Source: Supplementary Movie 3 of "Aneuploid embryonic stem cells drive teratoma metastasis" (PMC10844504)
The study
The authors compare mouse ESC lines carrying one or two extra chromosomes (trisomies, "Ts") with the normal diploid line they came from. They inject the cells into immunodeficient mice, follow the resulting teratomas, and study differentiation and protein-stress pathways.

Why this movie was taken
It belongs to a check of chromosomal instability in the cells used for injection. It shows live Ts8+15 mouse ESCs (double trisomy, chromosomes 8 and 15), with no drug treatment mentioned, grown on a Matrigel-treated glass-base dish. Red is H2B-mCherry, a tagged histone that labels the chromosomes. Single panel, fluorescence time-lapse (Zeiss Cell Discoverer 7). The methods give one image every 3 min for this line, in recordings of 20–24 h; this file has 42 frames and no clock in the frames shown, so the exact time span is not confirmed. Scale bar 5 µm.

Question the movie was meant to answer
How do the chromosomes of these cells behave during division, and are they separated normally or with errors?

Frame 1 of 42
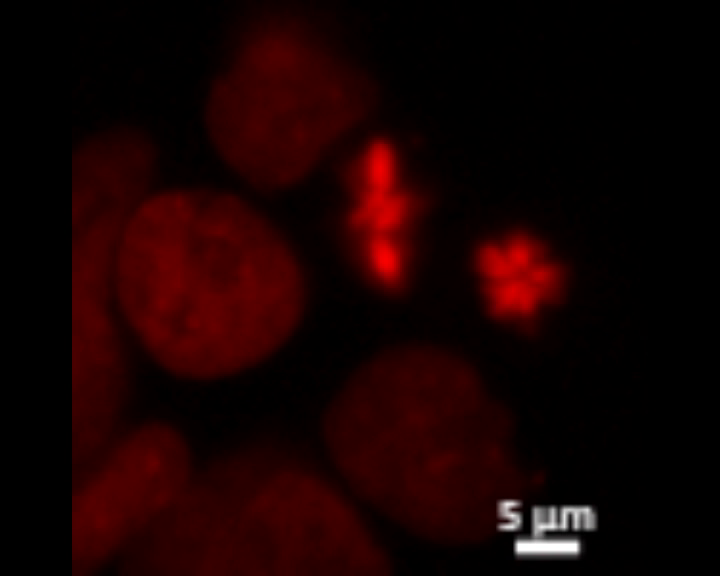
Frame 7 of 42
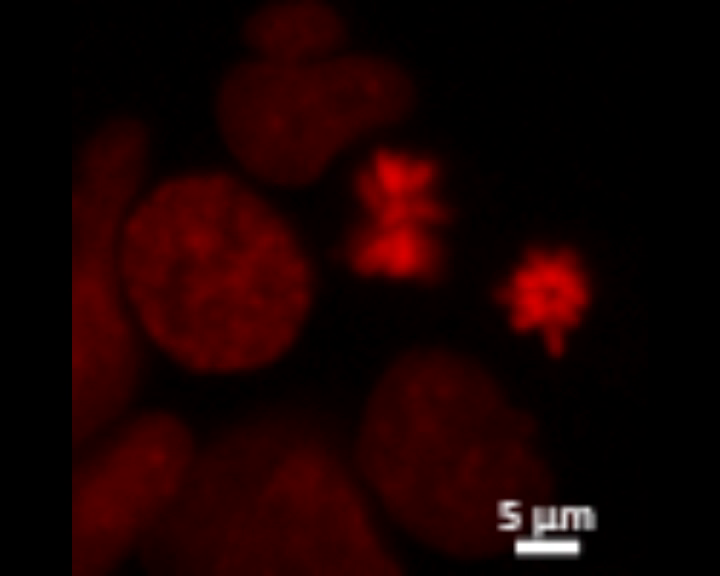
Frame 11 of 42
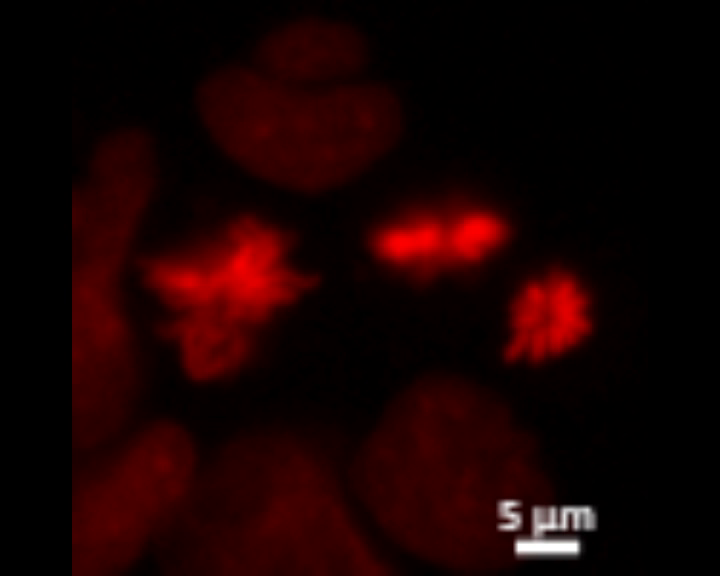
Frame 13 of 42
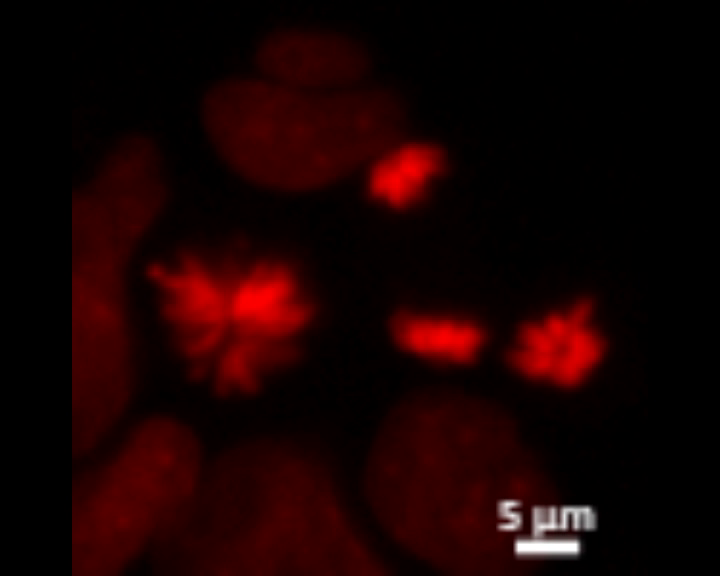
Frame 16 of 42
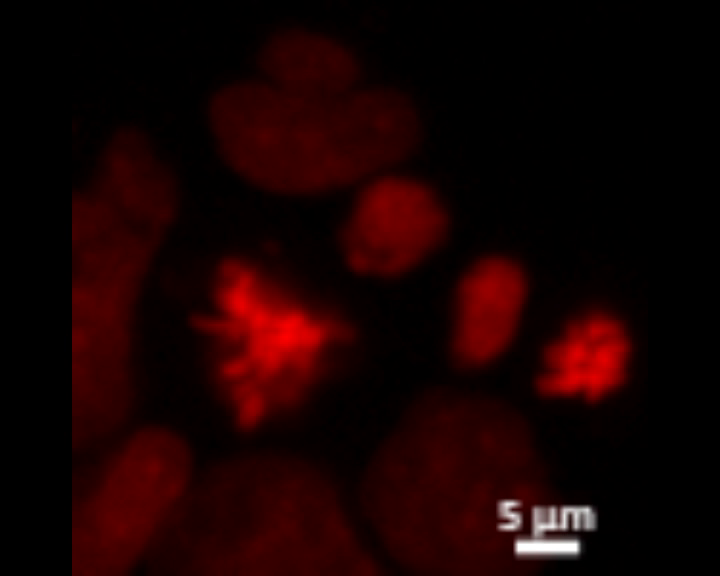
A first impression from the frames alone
The arrested rosette is too small, and never edge-on, for an ordinary metaphase plate. Seen: the rosette stays about 7 µm across and roughly radial in the frames shown, with no clear bar-shaped plate. The first cell's edge-on plate is about 11 µm long, so a similar plate seen face-on should be about 11 µm wide. Many of the first cell's views change by tens of degrees, while this figure keeps one appearance. Inferred: a roughly spherical cluster around one pole (monopolar spindle) fits both size and orientation better than a face-on bipolar ring. A reduced chromosome set or strong hypercondensation could also give the size. The earlier notes raised monopolarity only because of the delay; the geometry is separate evidence.

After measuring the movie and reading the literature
Tiny chromosome star never becomes a plate
In one of the dividing stem cells in this film, the chromosomes stay bunched in a round star about 7 µm wide and are never seen as a bar or pulled apart, which is too small to be an ordinary 11–14 µm chromosome plate seen face-on, although the film alone cannot show what holds them there.

The claim rests on one cell, and the deciding tests (z-stack, spindle and centrosome labels) cannot be run on this file. What can be measured is size, outline and change with time.

The right-hand Ts8+15 cell is already in mitosis at frame 1 and shows no anaphase by frame 42. Its chromosome cluster measures 6.9 by 6.0 µm in frames 1–26, and three thresholds agree within about 1 µm. In 36 of 36 usable frames it is never a bar (aspect ratio at most 1.38); six later frames are cut by the image edge. Plates in three other cells are all longer: 11.4–13.0 µm in its neighbour, and roughly 13–15 µm in Movies 1 and 2. A normal plate seen face-on is therefore very unlikely. There is no excess halo to suggest a larger object out of focus.

The orientation part is weaker. The upper-left cell also stays round in nine uncut frames, so a lasting round view is not proof of a ball. What stays constant in the rosette is its outline. Its inner pattern is as different after one frame as after six (0.60 throughout), while the same measure on the upper-left cell falls from 0.70 to 0.49. Turning or reshuffling of a ball would do this; so might moving arms in a fixed small ring.

A single-pole spindle is my leading reading at about 45%. A tripolar daughter set gathered at its pole has nearly the same outline (7.7 by 6.6 µm). Against it, monopolarity does not predict small size. The rosette holds about 76% of its neighbour's H2B signal, so compaction or fewer chromosomes must be added. That signal is only a rough guide: it is conserved through the neighbour's division but drops 6–9% through the tripolar one. A compact arrested cell without a pole and a small plate seen pole-on remain close rivals.

Round monopolar figures are known in monastrol-treated HeLa cells, and chromosome shortening during Eg5-inhibitor arrest is known too. What is left is one undrugged case in a mouse stem cell line.

The paper does not describe it. Its classes are bridges, laggards, multinucleation or micronuclei, and multipolar mitosis, and Ts8+15 times end near 90 min; this cell lasts at least 123 min if the 3 min interval applies. A cell without anaphase has no value on that axis. One cell says nothing about how often this happens, nor whether the extra chromosomes cause it.

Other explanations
1. Compact arrested cell without an organised pole (other spindle failure, hypercondensed chromosomes): about 25%. For: small, bright, signal rising slightly against dimming interphase signal. Against: regular radial arms throughout.
2. Small bipolar plate seen pole-on (fewer chromosomes or strong condensation): about 23%. For: the upper-left cell stays round in 9 of 9 uncut frames (32–40), so a lasting round view does not prove a ball; spin about the viewing axis would keep it; a small central dip is present (centre/ring 0.76–1.02). Against: brightness per area (about 140) equals the neighbour's edge-on plate (113–143), whereas a thin face-on disc should be dimmer (upper-left cell 90). H2B level differs between cells, so this is not decisive.
3. Normal-sized face-on plate: about 2%; 3 of 3 reference plates are far longer.
4. Optical cut through a larger object, blur or threshold artefact: about 5%. Three thresholds agree, halo is proportionate. Optical mode not found in the passages read.

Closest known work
Nearest: PMC5832872 (opened). HeLa cells in monastrol form monopolar spindles with chromosomes in a circle round unseparated centrosomes; the ordinary early rosette is a crescent. Same: round radial figure. Differs: drug, human cells, labelled poles.
PMC9747790 (opened): Eg5 inhibition gives monopolar spindles, arrest and shorter, condensed chromosomes attributed to long arrest. Differs: drug, spreads and fixed cells.
PMC4756715 (opened): trisomic and tetrasomic human cells have more anaphase bridges; no monopolar arrest in the passages read.
PMC13047055 (opened): mouse ESC spindle length rises with ploidy; no arrested rosette in the passages read.
Left as new: only that one such figure occurs in an untreated Ts8+15 mouse ESC, unremarked by the authors.

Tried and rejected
'One appearance' as strong evidence: rejected, since the upper-left cell is round in 9 of 9 uncut frames. Earlier I counted 11 frames for it; 41–42 touch the edge. Texture: a first polar test gave 0.40 for near and far pairs without control; a second had only 4 far control pairs; a third with matched lags confirmed the difference. Progressive shrinkage: not found. Chromosome number from H2B: rejected, since expression varies and conservation fails by 6–9% in the tripolar cell.

